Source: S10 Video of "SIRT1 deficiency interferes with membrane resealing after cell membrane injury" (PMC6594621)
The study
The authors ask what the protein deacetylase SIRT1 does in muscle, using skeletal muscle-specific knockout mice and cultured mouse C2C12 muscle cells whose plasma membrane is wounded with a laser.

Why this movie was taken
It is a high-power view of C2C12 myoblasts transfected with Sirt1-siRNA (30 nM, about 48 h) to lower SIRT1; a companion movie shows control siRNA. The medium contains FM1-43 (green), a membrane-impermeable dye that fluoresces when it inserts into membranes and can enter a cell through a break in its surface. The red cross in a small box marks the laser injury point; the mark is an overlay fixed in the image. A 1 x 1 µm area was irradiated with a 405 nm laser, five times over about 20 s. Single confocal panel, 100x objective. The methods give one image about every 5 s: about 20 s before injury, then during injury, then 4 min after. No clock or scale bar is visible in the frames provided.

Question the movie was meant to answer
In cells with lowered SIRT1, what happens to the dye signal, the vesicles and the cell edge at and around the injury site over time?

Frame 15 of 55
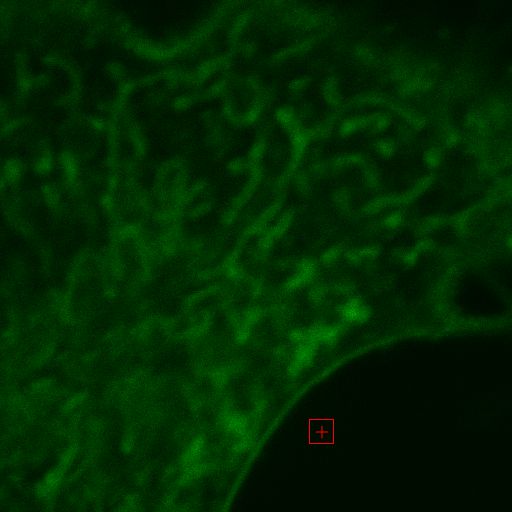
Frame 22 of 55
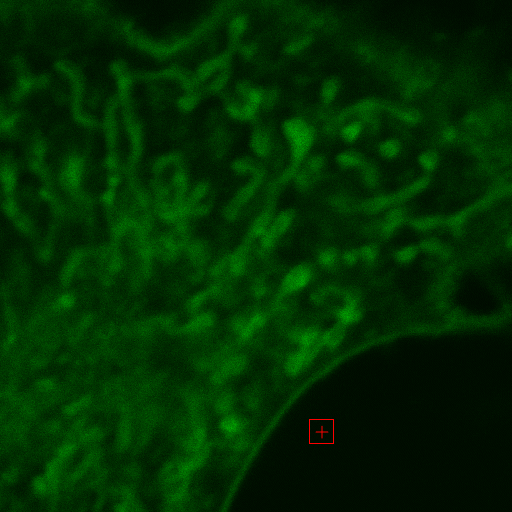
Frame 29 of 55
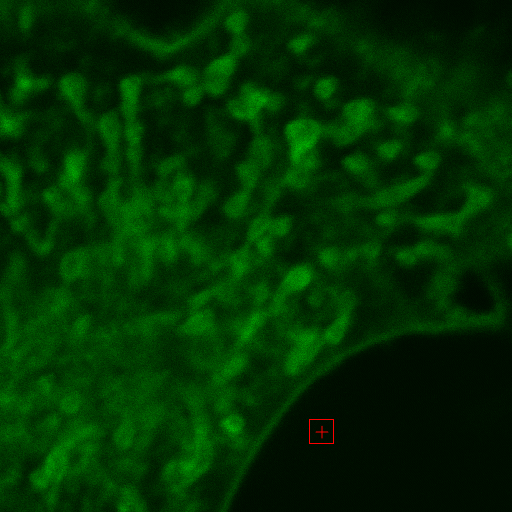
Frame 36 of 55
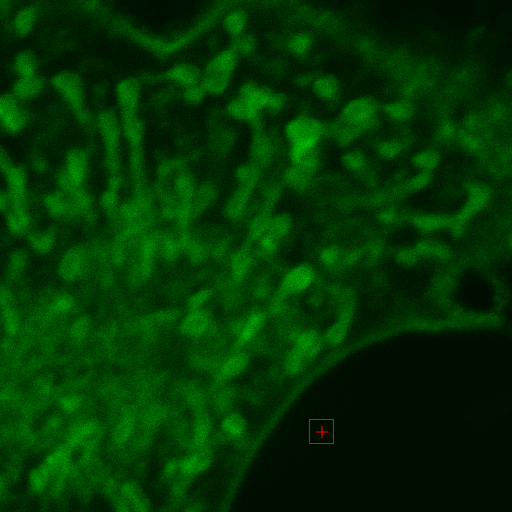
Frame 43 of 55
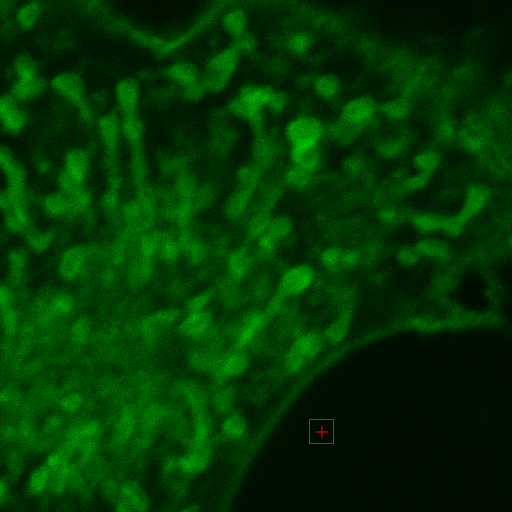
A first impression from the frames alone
Thin FM1-43-labelled tubules become clubs, then hollow dye-rimmed spheres across the whole cell. Seen: a sharp branched network at frames 13-15 becomes clubs and ovals by frames 27-29 and rims with dim centres by frames 50-55, with almost no return to tubules. Established: calcium overload can swell and fragment mitochondria. Inference: much of the FM1-43 'repair' signal in this cell sits in injured organelles, probably mitochondria. The internal signal would then depend on organelle membrane and potential as well as on the leak. The background mentions only vesicles. SIRT1 is linked to mitochondrial quality, so organelle fragility is an alternative to a pure surface-repair defect.

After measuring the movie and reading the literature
Dyed inner tubules swell after cell wounding
In one laser-wounded muscle cell with lowered SIRT1, thin dye-stained internal tubules swelled over about a minute into clubs and round bodies, a minority of them hollow; the movie cannot say which organelle this is or what causes it.

The decisive tests are missing: no organelle marker, no calcium-free medium, no unwounded dye-loaded cell. What follows is therefore a description of one cell, with an inferred identity.

When this SIRT1-lowered cell is wounded, dye enters and lights up a tubular internal network. Tubules already visible at frame 14 then become clubs, beads and round bodies by frames 26-28, mostly without return. The widest tenth of stained profiles grows from 12.65 to 16.5 px between frames 14 and 28, and to 18 px at the end. This holds up to 330-430 px from the wound (12.8 to 18.4 px) but not in the nearest zone (16.1 to 15.2 px). Two cell-edge lines used as focus references stay 10-12 px until frame 34; one then reaches 13-14 px. Some of the measured width is brightening, since median width also rose before the swelling, and swelling is patchy even along one tubule. Hollow bodies are a minority: 30 loose rings at frame 55, nine with a clear dip, by a test that undercounts.

The full tubule-to-club sequence was seen in 1 of 4 high-power cells. Of the other three, the NAM cell clearly gained rings (3 to 13), the PBS cell is doubtful (9 before wounding, 17 after), and the control-siRNA cell gained none (4 to 2). Yet that control cell's profiles also widened, 14.1 to 15.6 px by frame 16, with almost no dye entry. This counts against leak alone as the cause. With one cell per condition, nothing here supports a SIRT1-specific organelle weakness.

Mitochondria are my best guess (about 55%), from separate worm-like shapes with free ends and a weak brightness comparison with the nuclear margin. ER is a serious rival (about 30%): in laser-wounded ANO5-deficient myoblasts nearly half of it fragments. Calcium, osmotic swelling and light-activated dye damage cannot be told apart.

The paper calls these bodies vesicles and discusses their failure to fuse at the wound. Fig 3k shows rings without comment; the plots cover dye uptake and edge position. Wound-induced rounding of mitochondria and ER fragmentation are already known. What remains is a modest caution: in this cell some FM1-43 signal lies on inner organelles that change shape, so 'vesicles' should not be assumed to be repair vesicles. The deciding experiment is FM dye with matrix- and ER-targeted red proteins in one cell, plus calcium-free medium, a permeability-transition block, and permeabilised unwounded cells under the same light.

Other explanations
1) ER fragmentation or vacuolation, about 30%. For: laser injury fragments nearly half the ER in ANO5-deficient myoblasts; pore toxin vacuolates ER; some nuclear-margin stain in S4. Against: separate worm-like shapes with free ends. 2) Endosome, lysosome or repair-vesicle fusion, as the paper reads it, about 12%. For: bodies bead and touch. Against: a field-wide tubular network, swelling up to 330-430 px from the wound. 3) Focus or z drift, about 3%: edge lines keep 10-12 px to frame 34, one reaches 13-14 px late. 4) Brightening under a threshold: a real contributor, since the ROI mean rises 38% from frame 14 to 34 and median mask width had already risen before the swelling; it does not explain the shape changes seen by eye or the autocorrelation rise. 5) As causes rather than identities: light-activated dye damage, osmotic swelling and calcium cannot be separated here. S9 had the same imaging but little dye, so it does not control for dye phototoxicity.

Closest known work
Nearest: PMC6639303 (passages opened): laser-wounded ANO5-deficient human myoblasts reseal poorly and nearly half the ER fragments, against about 10% in healthy cells; BAPTA-AM reversed the excess FM1-43 entry. Same: wounded myoblast, internal network breaking up, FM1-43 assay. Differs: ER marker, another gene, no swelling of FM-stained tubules in passages read. PMC7044169 (passages opened): laser wounds turn tubular C. elegans epidermal mitochondria round over 5-10 min, calcium and MIRO-1 dependent, reversible by 24 h. PMC9712903 (passages opened): review; injury-proximal mitochondrial fragmentation in mammalian cells needs DRP-1 and helps repair (Horn 2020, original not opened). PMC6669444 (passages opened): toxin pores vacuolate ER. PMC8688924: abstract only. Left as new: only that FM1-43 itself displays the tubule-to-club swelling in one wounded SIRT1-lowered C2C12 cell.

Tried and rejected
Strict ring matching was too insensitive; a looser test still undercounts. LoG scale and eccentricity gave weak trends. No clean swelling wave from the wound. Edge-width script stopped after two of three edges and the kymograph was never made. Output cut off in a check (S9 late, S3). S7 and S8 unusable. Searches found no direct report of FM1-43 showing this swelling, but the search covers titles and abstracts only. Dropped from my first draft: a leak-driven cause, and 'tracks leak better than genotype'.

